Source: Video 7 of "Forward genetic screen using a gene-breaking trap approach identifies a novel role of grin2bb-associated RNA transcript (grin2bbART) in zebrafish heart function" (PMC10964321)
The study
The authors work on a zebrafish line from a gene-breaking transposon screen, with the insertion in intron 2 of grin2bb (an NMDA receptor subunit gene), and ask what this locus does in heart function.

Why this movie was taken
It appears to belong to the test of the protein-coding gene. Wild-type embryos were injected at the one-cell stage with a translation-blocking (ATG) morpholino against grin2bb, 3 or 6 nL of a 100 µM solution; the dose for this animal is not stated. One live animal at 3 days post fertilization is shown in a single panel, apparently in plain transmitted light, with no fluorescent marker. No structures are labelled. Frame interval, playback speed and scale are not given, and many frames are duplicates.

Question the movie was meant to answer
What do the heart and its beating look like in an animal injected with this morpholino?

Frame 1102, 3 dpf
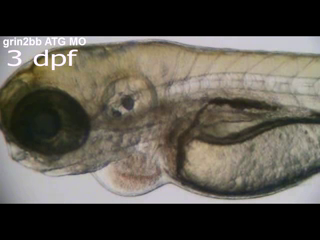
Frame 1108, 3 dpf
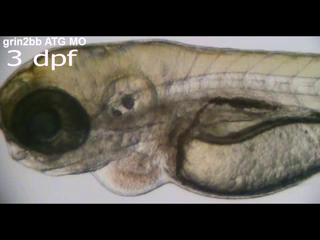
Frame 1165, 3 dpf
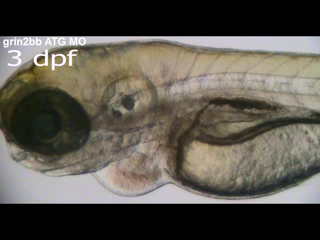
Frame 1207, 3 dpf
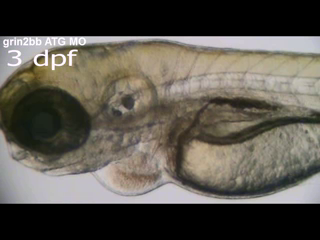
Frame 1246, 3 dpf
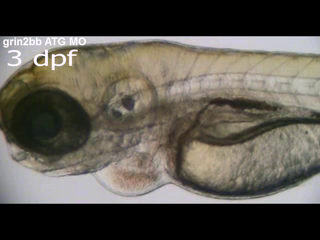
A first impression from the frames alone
Heart restarts with a very short warm-up and settles faster than before the arrest. Frames: the first two intervals after the silence are about 18 and 15 movie frames, and spacing then stays near 15, against about 19 before the arrest. Established: a heart recovering from pacemaker suppression usually starts slowly and warms up, while stretch of the pacemaker region speeds it in most animals tested. Inference: the overfilled inlet may drive the faster rate, or the pacemaker may have distinct silent and fast states. The rate stays high after the atrium has returned to its earlier size, so chamber stretch alone explains it less well unless the still slightly full veins matter.

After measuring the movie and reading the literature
Stalled fish heart restarts faster than it stopped
In both zebrafish embryo hearts whose long pause I could time (one morpholino-injected, one apparently mutant), the heart restarted at an average rate about a third faster than before it stopped; why is untested.

First, what could not be tested. Neither timed film has more than one long pause, no normal heart is stopped for comparison, frame timing is unknown, and nothing records voltage or ions. The cause of what follows is open.

The first reader's observation holds. In this 3-day zebrafish, labelled as injected with the grin2bb start-site morpholino, the heart beats every 19.7 movie frames on average, stops for about 569, then beats every 15.0. Atrium and ventricle measured apart agree. Only the first restarted interval, 17.9 frames, hints at warm-up. A playback change at the restart is unlikely, because the file's frame cadence keeps its phase across it; that check is weaker for the period before the arrest.

The heart was not steady before it stopped. Block fits lengthen from 18.6 to 20.6 frames and the last interval is 27.5, though the one before it was 19.0. So part of 'faster than before' compares a restarted heart with a slowing one; yet the restarted heart also beats faster than at the film's opening. The calcium film Video8 does the same: its period goes from 21.9 to 26.4 frames, it is silent for 383, and it resumes at 15.9, relaxing to 17.1. A fast restart is therefore seen after 2 of 2 timed pauses, in two hearts.

Stretch is weakened, not excluded. The vein inlet darkens with blood in the arrest and clears later, but interval does not follow it (rho -0.03), and the fullest moment has the longest interval. Brightness is only a proxy and did not fully return to its earlier level.

I favour a failing pacemaker that tires in a bout, and is reset by silence (60% for these two hearts). Against it: the main movie shows no slowing after restart; the pre-stop slowing is irregular in both films; long single gaps in Video8 were not followed by fast runs; and the ECG in Fig. 2B has a longer interval after its pause. Tricaine, stated in the Methods, is a live rival.

The paper reports pauses and resumption, and its Fig. 8G shows closer spikes after a pause without comment. Nearest known: isolated zebrafish hearts with three pacemaker mechanisms blocked show pauses and bursts at 221 against a pre-drug 149 beats/min. What is added is a drug-combination-free, within-animal comparison in two embryos: a new case of a known kind. The text says this morpholino did not resemble the mutant, yet the movie shows a mutant-like arrest; its label deserves checking.

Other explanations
1) Stretch from overfilling. For: inlet brightness falls from 76 to 49 in arrest and is still 69 at the end, so some extra filling may persist; atrial brightness is near baseline by frames 1100-1150; slack versus preloaded zebrafish node tissue was studied in PMC8919049, which also cites stretch responses in zebrafish. Against: the interval does not follow inlet brightness (rho -0.03; without the first 0.16, p=0.54), and the fullest interval is the longest. Brightness is a proxy, so this weakens stretch without excluding it. Sole driver 15%; contributor or restart trigger 35%.
2) Release from vagal inhibition with rebound: 10%. Immature vagal control at 2 dpf (the age given in Methods for calcium imaging) argues against a shared cause; untested.
3) Anaesthetic or low oxygen: Methods state tricaine; no dose or control for this movie. Contributor 25%.
4) Playback change or splice: 5%. Stable phase across the restart and smooth body position; weak test before the arrest; Video8 playback not tested beyond finding no exact duplicates.
5) Exit block with a silently firing node: a pure block does not by itself give a faster rate later. 10%.
These overlap and need not sum to one.

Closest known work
Nearest, opened in passages: PMC8919049. Isolated zebrafish hearts with funny current, T-type calcium current and ryanodine receptor blocked together (n=6) show long pauses (9.6 s) and bursts (8.8 s) at 221 versus 149 beats/min before drug; authors suggest stretch or calcium overload as the restart. Same: pauses plus beating faster than the comparison rate. Left as new here: no drug combination, intact embryo, and a before/after comparison around one spontaneous pause in each of two hearts, with slowing before it. That is a small addition.
PMC10964321 (source, opened in passages): pause and restart, and the faster spikes visible in Fig. 8G, uncommented.
PMC8733579 (opened in passages): optogenetic arrest of embryonic zebrafish hearts; no rebound rate in the passages read.
Search result only, not opened: PMC9642998, PMC7219707 (zebrafish sinus arrest); PMC7388775, PMC8382116 (stretch and the node); PMC8198068 (sodium in pacemaker cells, model); PMC11413934 (larval hypoxic arrest).

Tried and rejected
Uneven playback: unlikely at the restart, less well tested before the arrest. Bias from one region: rejected, two regions agree. Filling as sole driver: not supported by the brightness proxy. Two fixed states, silent and fast: does not account for slowing before the stop. Beat counts from the Video9 screen trace: dropped, later peaks lie only 2-4 pixels apart. Video1 timing: dropped, body movement dominates.

